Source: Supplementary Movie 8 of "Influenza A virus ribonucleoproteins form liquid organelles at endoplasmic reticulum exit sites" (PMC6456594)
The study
The authors image human cells infected with influenza A virus to study viral inclusions, cytosolic spots where viral ribonucleoproteins (the viral RNA segments with their bound proteins) gather, and test how these spots behave under different treatments.

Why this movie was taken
It is part of a set comparing cells given solvent (DMSO) or a drug acting on the cytoskeleton. A549 cells (human lung epithelial line) were transfected with GFP-tagged viral nucleoprotein (GFP-NP) and co-infected with wild-type PR8 virus at an MOI of 10. This cell received nocodazole (10 µg/mL), which depolymerises microtubules, at 8 h post-infection according to the movie description (the figure legend gives 4 h), and was filmed at 10 h post-infection. Single greyscale panel: brightness is GFP-NP, which is incorporated into viral ribonucleoproteins; the paper calls the bright cytosolic spots viral inclusions. One frame every 2.0 s for 5 min; the clock reads min:s. A white box added by the authors marks a region of interest in some frames. Scale bar 10 µm.

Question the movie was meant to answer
How do viral inclusions behave over time, individually and relative to one another, when microtubules are depolymerised?

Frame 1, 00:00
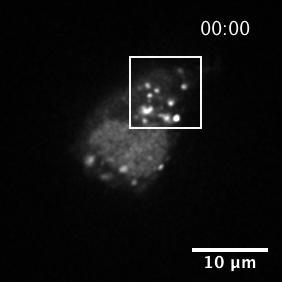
In this infected lung epithelial cell, the nucleus makes viral ribonucleoproteins (vRNPs) and the cytosol collects them into inclusions. From other work, each of the eight genome segments is coated in NP and carries a polymerase. The vRNPs leave the nucleus through CRM1-dependent export and bind Rab11 membranes through the polymerase. They then concentrate at sites thought to help the segments meet before budding. Rab11 vesicles normally travel on microtubules, which can deliver material, pull inclusions apart and bring them together. Nocodazole removes those tracks, so the movie asks what inclusions still do without them: stay put, drift, fuse or divide.

At 10 h, GFP-NP fills the roughly 10 µm nucleus with a moderate, grainy signal, so much NP remains there, though free NP and NP in vRNPs look alike. Outside, most of the bright signal is packed into discrete inclusions, many close to 1 µm or smaller, over a faint cytosol. They crowd on one side of the nucleus, with a few along its opposite edge. Most are compact and rounded, but one near the nucleus is two-lobed and another is drawn out beside the brightest sphere. These could be fusing, dividing, or merely touching or overlapping; one frame cannot tell.

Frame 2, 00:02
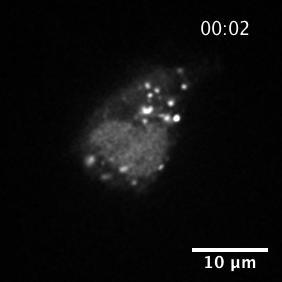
The inclusions hold their places over these two seconds. Every bright one can be matched between the frames, with shifts of no more than about 0.1 µm. Motors on microtubules typically carry vesicles at around 1 µm/s, so a steadily transported inclusion would have moved well over its own width. The stillness fits the loss of tracks after nocodazole, but inclusions also pause in cells with intact microtubules, so such a short interval is weak evidence.

The two-lobed inclusion keeps its shape, and the drawn-out one stays separate from the bright sphere beside it. Neither pair has fused or split, so they may be only touching or overlapping, or changing too slowly to show yet. The nuclear edge, now unobstructed, dips inward beside the main cluster. The inclusions may have gathered around a perinuclear membrane region there, perhaps where Rab11 recycling endosomes collect, but no marker here identifies it.

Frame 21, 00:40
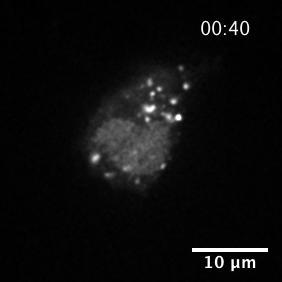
The inclusions stay in nearly the same arrangement for 38 s, which strengthens the case that directed transport is largely absent without microtubules. Most have moved about 0.4 µm, steadily and in one direction, and the nucleus moved with them, so it is drift of the whole cell or stage. Once that is allowed for, neighbours in the main cluster keep almost the same spacing. The large inclusion at the far edge of the nucleus creeps roughly 0.3 µm relative to the cluster, inward, and its core brightens by about half by 00:32. It is probably rising into focus as the cell settles or tilts, although gain of vRNP material is possible.

Inclusions can still change shape in place. The outermost member of the upper trio was round until about 00:20, became elongated by 00:28 and remains so, perhaps a soft body deforming, a start of division, or a second inclusion coming into focus. The inclusion between the two-lobed body and the outer pair starts to dim after about 00:20. The two-lobed inclusion has not rounded up, and the drawn-out one still has not merged with its bright neighbour. No fusion or completed division is visible, so contact alone does not make these pairs coalesce quickly here.

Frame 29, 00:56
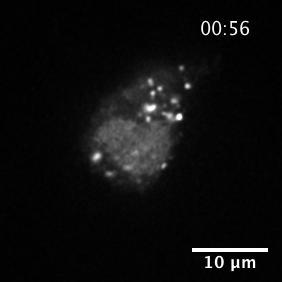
Without microtubules, the inclusions remain held in place, and the few changes are local to single bodies. Over these 16 s most shift by only 0.1-0.2 µm, largely in step with the nucleus, so spacing in the main cluster is preserved. This looks more like confinement in crowded cytoplasm, perhaps with attachment to membranes, than transport.

One inclusion, between the two-lobed body and the outer pair, changes most: it becomes dimmer and more diffuse, and a faint spot is visible beside it from about 00:46. Its bright neighbours keep their intensity, so bleaching is unlikely. It may be tilting or sinking out of the focal plane, or loosening and shedding some vRNP-bearing material; one plane cannot separate these.

The elongated member of the upper trio tilts slightly but does not split, making imminent division less likely. The drawn-out inclusion still has not merged with its bright neighbour, and the two-lobed one has not rounded up.

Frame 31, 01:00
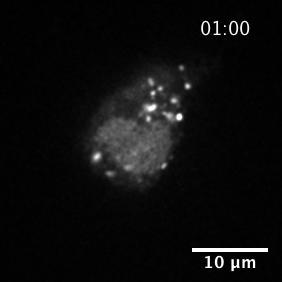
The inclusions stay confined without microtubules. Over these 4 s every bright one can be matched, and none moves clearly more than the roughly 0.1 µm that separates noise from motion here. In other infected cells vRNP signals on microtubules averaged about 1.5 µm/s in runs of a few micrometres (PMC3120830), so none of the bright inclusions in this plane is being hauled along a surviving track.

The inclusion that had dimmed and spread begins to recover: its core is about a fifth brighter and more compact, with the faint spot still beside it. That argues against continuous dissolution and makes tilting or a small change in depth more likely, though 4 s cannot settle it. The two-lobed, drawn-out and elongated inclusions all keep their shapes, so still no fusion or division is visible. The authors' box at 00:58 encloses this main cluster as their example of reduced movement under nocodazole, and close neighbours here would have the best chance to interact.

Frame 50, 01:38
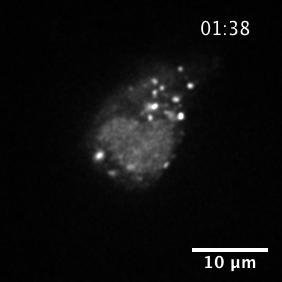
Without microtubules the inclusions still keep their neighbourhood, and what changes is individual bodies. Most shift about 0.3 µm together with the nucleus, which is whole-cell or stage drift. The outermost inclusion, farthest from the nucleus, is the exception: relative to the others it creeps about 0.4 µm over 38 s, partly sideways and partly toward the cluster, far slower than motor transport and compatible with local cytoplasmic or actin-based movement.

The clearest loss is in the drawn-out inclusion beside the bright sphere: its core falls by over a third and spreads into a diffuse patch. It may be dispersing or sinking out of focus; the sphere does not visibly gain. The inclusion that had dimmed earlier meanwhile becomes brighter and more compact, so its fading was probably tilt or defocus rather than dissolution. The elongated member of the upper trio becomes rounder by about 01:20 without producing an obvious bright daughter, which weakens the division reading; a soft body relaxing or one turning end-on both fit. The two-lobed body's dimmer lobe weakens but remains.

A faint spot appears in the peripheral cytosol by 01:32, perhaps a small vRNP-bearing body entering focus.

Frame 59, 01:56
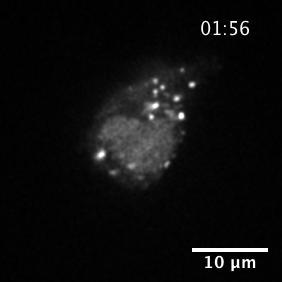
The inclusions stay confined without microtubules, now for nearly two minutes. Over these 18 s most shift about 0.2 µm in step with the nucleus, again whole-cell or stage drift, and the spacing of the main cluster is kept.

The outermost inclusion is the main exception. It holds its place and most of its brightness until about 01:52, then by 01:56 dims and shifts roughly 0.2 µm relative to its neighbours. The cluster does not dim with it, so bleaching is unlikely; it is probably slipping out of the focal plane, though loss of vRNP material is possible. The late step suggests that its slow creep comes in small local displacements, perhaps from actin or cytoplasmic jostling.

The drawn-out inclusion looks somewhat fainter by 01:56, but the bright sphere beside it does not brighten, so there is no sign that one is feeding into the other. The two-lobed body persists, and no fusion or division is visible.

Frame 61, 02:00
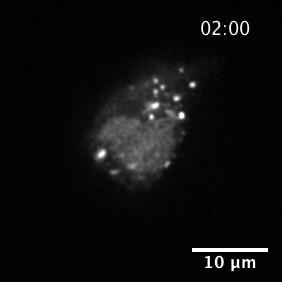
The inclusions remain confined without microtubules, and these 4 s bring no fusion, division or directed run. Neighbours in the main cluster keep their spacing, with shifts close to the 0.1 µm noise level.

The outermost inclusion stays dim but does not fade further. Its shifts of about 0.1 µm from frame to frame are no larger than its own positional scatter, so it has simply come to rest after its last step. The dimming that has stopped still fits a body sitting slightly out of focus, although a loss of vRNP material that has since ended cannot be excluded.

The drawn-out inclusion is now a loose, diffuse patch whose outline varies a little from frame to frame, as a soft or defocused body might, but it remains distinct from the bright sphere. The two-lobed body also persists, so close neighbours still show no quick coalescence after two minutes.

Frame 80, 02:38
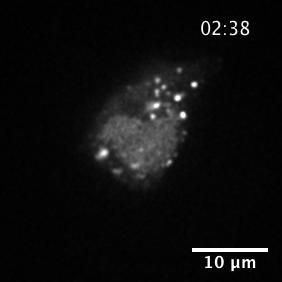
Without microtubules the inclusions still keep their neighbourhoods, but individual bodies creep and change in place. Most shift about 0.2 µm with the nucleus, again whole-cell or stage drift. Relative to its neighbours, the outermost inclusion moves about 0.4-0.5 µm, mainly between 02:08 and 02:26 and mostly sideways rather than toward the cluster. That change of direction supports local actin or cytoplasmic jostling over steady transport inward.

The inclusion that had faded and recovered in the first minutes becomes clearly brighter and larger by 02:32, with a faint tail on its outer side. Its brief dip around 02:20 is shared by the nucleus and most other inclusions, so it is an image-wide dimming and not loss of vRNPs. Two faint small bodies begin to show nearby, one beside the two-lobed inclusion and one beside the upper trio. The upper-trio member nearest the nucleus lengthens and looks almost two-lobed by 02:38, but does not separate. The drawn-out inclusion becomes fainter and looser beside the bright sphere. Some bodies gain as others fade, which could be vRNP exchange, but a slow tilt or depth change of the cell explains both more simply. No completed fusion or division is visible.

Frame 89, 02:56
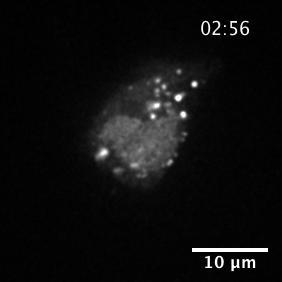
The inclusions stay confined without microtubules, and with little whole-cell drift over these 18 s the main cluster holds to about 0.1 µm. The outermost inclusion makes one small step of about 0.2 µm toward the cluster between 02:40 and 02:44, then slips sideways by roughly as much before 02:56. It has now changed direction several times in short moves, which fits local actin or cytoplasmic jostling better than sustained transport.

The upper-trio member nearest the nucleus becomes uneven: the lobe farther from the nucleus stays the brighter and the nearer one fades, without moving apart. This is not a completed division; material may be redistributing within one soft body, or one lobe may be leaving focus.

The tailed inclusion keeps its outer tail throughout, neither absorbing nor shedding it, so the tail is probably a small adjoining body or extension. The two-lobed inclusion persists, but the drawn-out one beside the bright sphere is reduced to a haze and is hardly a separate body. It did not coalesce visibly with the sphere; dispersal or loss of focus is likelier. Small bodies beside the two-lobed inclusion and along the nuclear edge are now plainer, which favours a slow change in depth.

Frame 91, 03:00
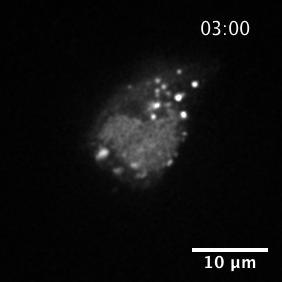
Without microtubules the inclusions remain confined, and these 4 s bring no visible fusion, completed division or directed run. Neighbours in the main cluster keep their spacing to within about 0.1 µm, and the outermost inclusion also holds still after its last small moves. Such pauses between small displacements fit intermittent cytoplasmic or actin-driven jostling better than steady transport, although 4 s adds little evidence.

The uneven upper-trio member keeps its faint lobe on the nuclear side, so it neither pinches apart nor rounds up. The tailed inclusion likewise keeps its outer tail. The two-lobed body's dimmer lobe looks slightly fainter, but its bright lobe does not gain in step, so there is no evidence of material flowing between them. At the far edge of the nucleus, the large inclusion's bright core dips in two frames while the body stays in place; so brief a change is within its flicker and does not show loss of vRNPs.

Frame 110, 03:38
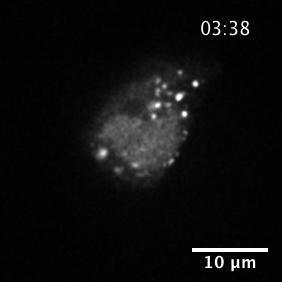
Without microtubules the inclusions remain confined, but some reshape where they sit. The main cluster drifts only about 0.1 µm over 38 s and keeps its spacing. The outermost inclusion moves about 0.2 µm toward it, mostly between 03:12 and 03:26, then pauses, another brief step that fits local jostling.

The clearest change is in the large inclusion at the far edge of the nucleus: its outer, drawn-out end shortens and it is rounder by 03:38, while its core dims by about a fifth around 03:30 and partly recovers. A soft, liquid-like body relaxing under surface tension would become rounder, but it should not dim, so tilting or a change in depth is the likelier reading. In the upper-trio member nearest the nucleus, the faint lobe evens out again with its partner without merging or separating, so a reversible change in depth or tilt looks likelier than lasting loss of material there too.

The peripheral faint spot fades by 03:12 and is gone by 03:20, probably out of focus. The two-lobed and tailed inclusions persist, with no completed fusion or division.

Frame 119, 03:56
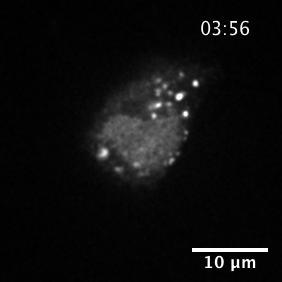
Without microtubules the inclusions remain confined, and the outermost one again advances by a brief step. It moves about 0.3 µm toward the cluster, roughly 0.2 µm of it between 03:46 and 03:50, then holds its new place, dimmer by about a fifth, while its bright neighbours shift no more than about 0.1 µm. A single hop in a mostly still interval fits release from a local cage, or an actin-driven nudge, better than a motor run.

The two-lobed body keeps its form: its bright lobe stays a short oval, as elongated as before, and the dimmer lobe is still recognisable beside it, so neither fusion nor separation is under way. The large inclusion across the nucleus becomes uneven again, its side toward the nucleus brighter, which favours tilting over lasting relaxation into a sphere. The small body beside the two-lobed inclusion keeps getting slowly brighter. The tailed inclusion persists, with no completed fusion or division.

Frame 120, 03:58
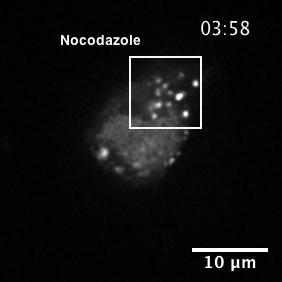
Without microtubules the inclusions stay confined over these 2 s. The main cluster keeps its spacing to within about 0.1 µm, and the outermost inclusion holds the place it reached in its last hop, still dim.

The two-lobed body keeps its dimmer lobe distinct beside the bright one; a slight shortening of the bright lobe is no larger than its usual variation between frames. The nucleus and most inclusions look about a tenth dimmer in this frame, an image-wide step, so it does not report loss of vRNPs.

The tailed inclusion keeps its extension, and the large inclusion across the nucleus stays uneven. No inclusion fuses, divides or makes a directed run. The authors' box, labelled Nocodazole, again encloses the main cluster as their example of reduced movement, and its close neighbours still remain separate after almost four minutes.

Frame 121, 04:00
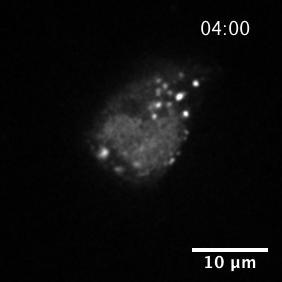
The inclusions stay confined without microtubules, and these 2 s bring no movement above the roughly 0.1 µm noise level. The outermost inclusion remains dim and in place; since its last hop it has shifted by little more than the noise in 10 s, as expected of a body settling into a new local cage rather than being carried along.

The bright lobe of the two-lobed body keeps its short oval form, with the dimmer lobe distinct beside it, and the tailed inclusion keeps its extension. The cytosol around the cluster shows no rise that would suggest release of vRNPs, and the slight dimming of inclusions is shared by the nucleus, so it belongs to the image. No fusion or division is visible; two seconds add only a further moment of rest.

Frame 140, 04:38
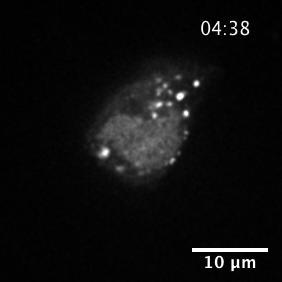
Without microtubules the inclusions stay confined, but the outermost one makes its clearest approach yet, about 0.5 µm over 38 s, inward and sideways, while its bright neighbours shift only about 0.1 µm. The movement runs through most of the interval, a little faster after 04:20, and looks like a continuous creep rather than one hop, so local actin-driven or cytoplasmic flow now seems as likely as cage escape. Its speed, near 0.015 µm/s, is about a hundred times below microtubule transport. It is elongated by 04:38, perhaps deforming as it moves or tilting.

The two-lobed body's bright lobe keeps its short oval form and the dimmer lobe is still distinct, so there is no progressive fusion.

The small inclusion between this body and the brightest one becomes gradually brighter and more compact, while one at the far nuclear edge fades by 04:12 and the outermost member of the upper trio continues to weaken. These bodies lie far apart, so separate focal changes are likelier than vRNP exchange. No completed fusion or division is visible.

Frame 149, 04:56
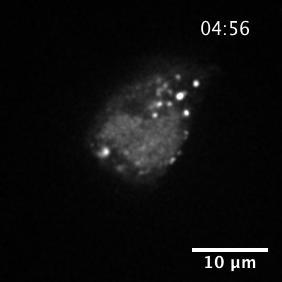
The inclusions stay confined without microtubules, and the outermost one has stopped approaching the cluster. It holds its place to within about 0.1 µm over these 18 s while losing its elongated shape, and is rounder by 04:56. A soft body relaxing after being pulled would do this, but so would one turning end-on. The pause means its last approach was another temporary displacement, as expected of local actin-driven or cytoplasmic movement rather than sustained transport.

The two-lobed body keeps its dimmer lobe beside the bright one, and both are fainter than before without drawing together, so the pair still shows no sign of coalescing.

The large inclusion across the nucleus keeps its bright side toward the nucleus, and its outer part looks weaker. Members of the upper trio also dim in place, continuing a slow decline, without a neighbour clearly gaining signal, so focal change is likelier than vRNP exchange; a brief image-wide dimming near 04:50 exaggerates it. The brightest inclusions barely move, and no completed fusion or division is visible.

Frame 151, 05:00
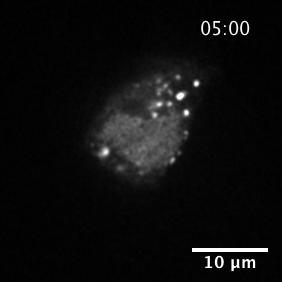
The inclusions end the five minutes as they spent most of it, confined without microtubules: over these 4 s neighbours in the main cluster keep their spacing to within about 0.1 µm, and the outermost inclusion stays where its last approach left it. The brightest inclusion's core looks slightly longer toward its outer tail from 04:58. The small tail body could be merging with it, but tilt is as likely.

Across the movie, no inclusion makes a sustained motor-speed run, and no fusion or division is completed. One touching pair did not last: the drawn-out inclusion beside the bright sphere faded into haze by about 02:56, by dispersal or loss of focus, with no sign that the sphere took it up. The two-lobed body kept both lobes, the inner one much weakened. This fits other work in which nocodazole strongly reduces the motility of these inclusions (PMC10695400), and suggests that microtubules normally supply much of the force that brings them together and pulls them apart, while slow local jostling, probably actin-driven or cytoplasmic, continues. The persistence of most bright inclusions also suggests they need no intact tracks to hold together over minutes. One cell in one plane cannot prove this; the DMSO cells are the needed comparison.

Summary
From other work, vRNPs made in the nucleus are exported and gather with Rab11 membranes in cytosolic inclusions, which microtubule motors can carry, join and split. In this nocodazole-treated cell, GFP-NP remains abundant in the nucleus and most bright inclusions sit beside a nuclear indentation. From 00:00 to 05:00 the nucleus and inclusions drift together by about 1.5-2 µm, but most cluster members shift only a few tenths of a micrometre relative to one another. The outermost inclusion is the exception: in intermittent steps, and a slow creep from about 04:00 to 04:38, it approaches the inclusion that becomes tailed, from about 4.4 to 2.5 µm centre to centre. Other bodies change in place. One fades around 00:46-00:56, recovers, and after 02:20 becomes the brightest and largest, with a tail. The two-lobed body slowly loses most of its inner lobe, and the upper trio weakens, especially after 02:40. The drawn-out inclusion beside the bright sphere fades from about 00:40 to a haze by 02:56.

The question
Largely answered for this cell. With microtubules depolymerised, inclusions stay confined, keep nearly the same neighbours and make no sustained motor-speed run once whole-cell drift is removed. Individually they deform, brighten or fade; relative to one another, only the outermost clearly relocates, by about 2 µm in five minutes. No fusion or division is unambiguous, though the drawn-out inclusion's loss and the tailed one's growth could hide exchange or merging. The matching DMSO cell (Supplementary Movie 7) behaves differently: its inclusions reshuffle, stretch and separate along the nuclear edge, and over a minute they shift relative to one another about 0.3 µm at the median, against about 0.1 µm here. In the nocodazole cell of Supplementary Movie 5 the pattern also changes little over minutes. Reduced motility under nocodazole is reported in other infected cells too (PMC10695400). These are single cells that differ in brightness and noise, without a tubulin marker or depth information, so they support but do not prove that microtubules drive movement, meeting and separation.

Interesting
First, the tailed inclusion and one of the outer pair become much brighter, and small bodies appear beside the two-lobed inclusion and along the nuclear edge, while the drawn-out, two-lobed and upper-trio bodies weaken. vRNPs may be redistributing, but a slow tilt or focus change, bringing some bodies into the plane and taking others out, explains it more simply. Confidence in exchange is low; fast volumetric imaging with photoactivatable NP would test it.

Second, the outermost inclusion moves in steps and pauses, with changing direction. Actin forces or release from local cages could explain this; I am fairly sure of the movement, not the cause. Track inclusions in three dimensions with nocodazole plus actin or myosin inhibitors.

Third, the cluster stays beside the nuclear indentation and its members do not fuse. From other work, vRNPs still rearrange inside inclusions of nocodazole-treated cells (PMC10154025), so rare encounters, rather than loss of the liquid state, may limit fusion here. Nocodazole has also been seen to scatter vRNP spots (PMC3120830) or leave large inclusions near the plasma membrane (PMC10695400), so something may tether this cluster, or it may have been stranded when the tracks were lost. The location is clear; tethering is speculative. Image Rab11, ER, Golgi and centrosome markers before and after adding drug.

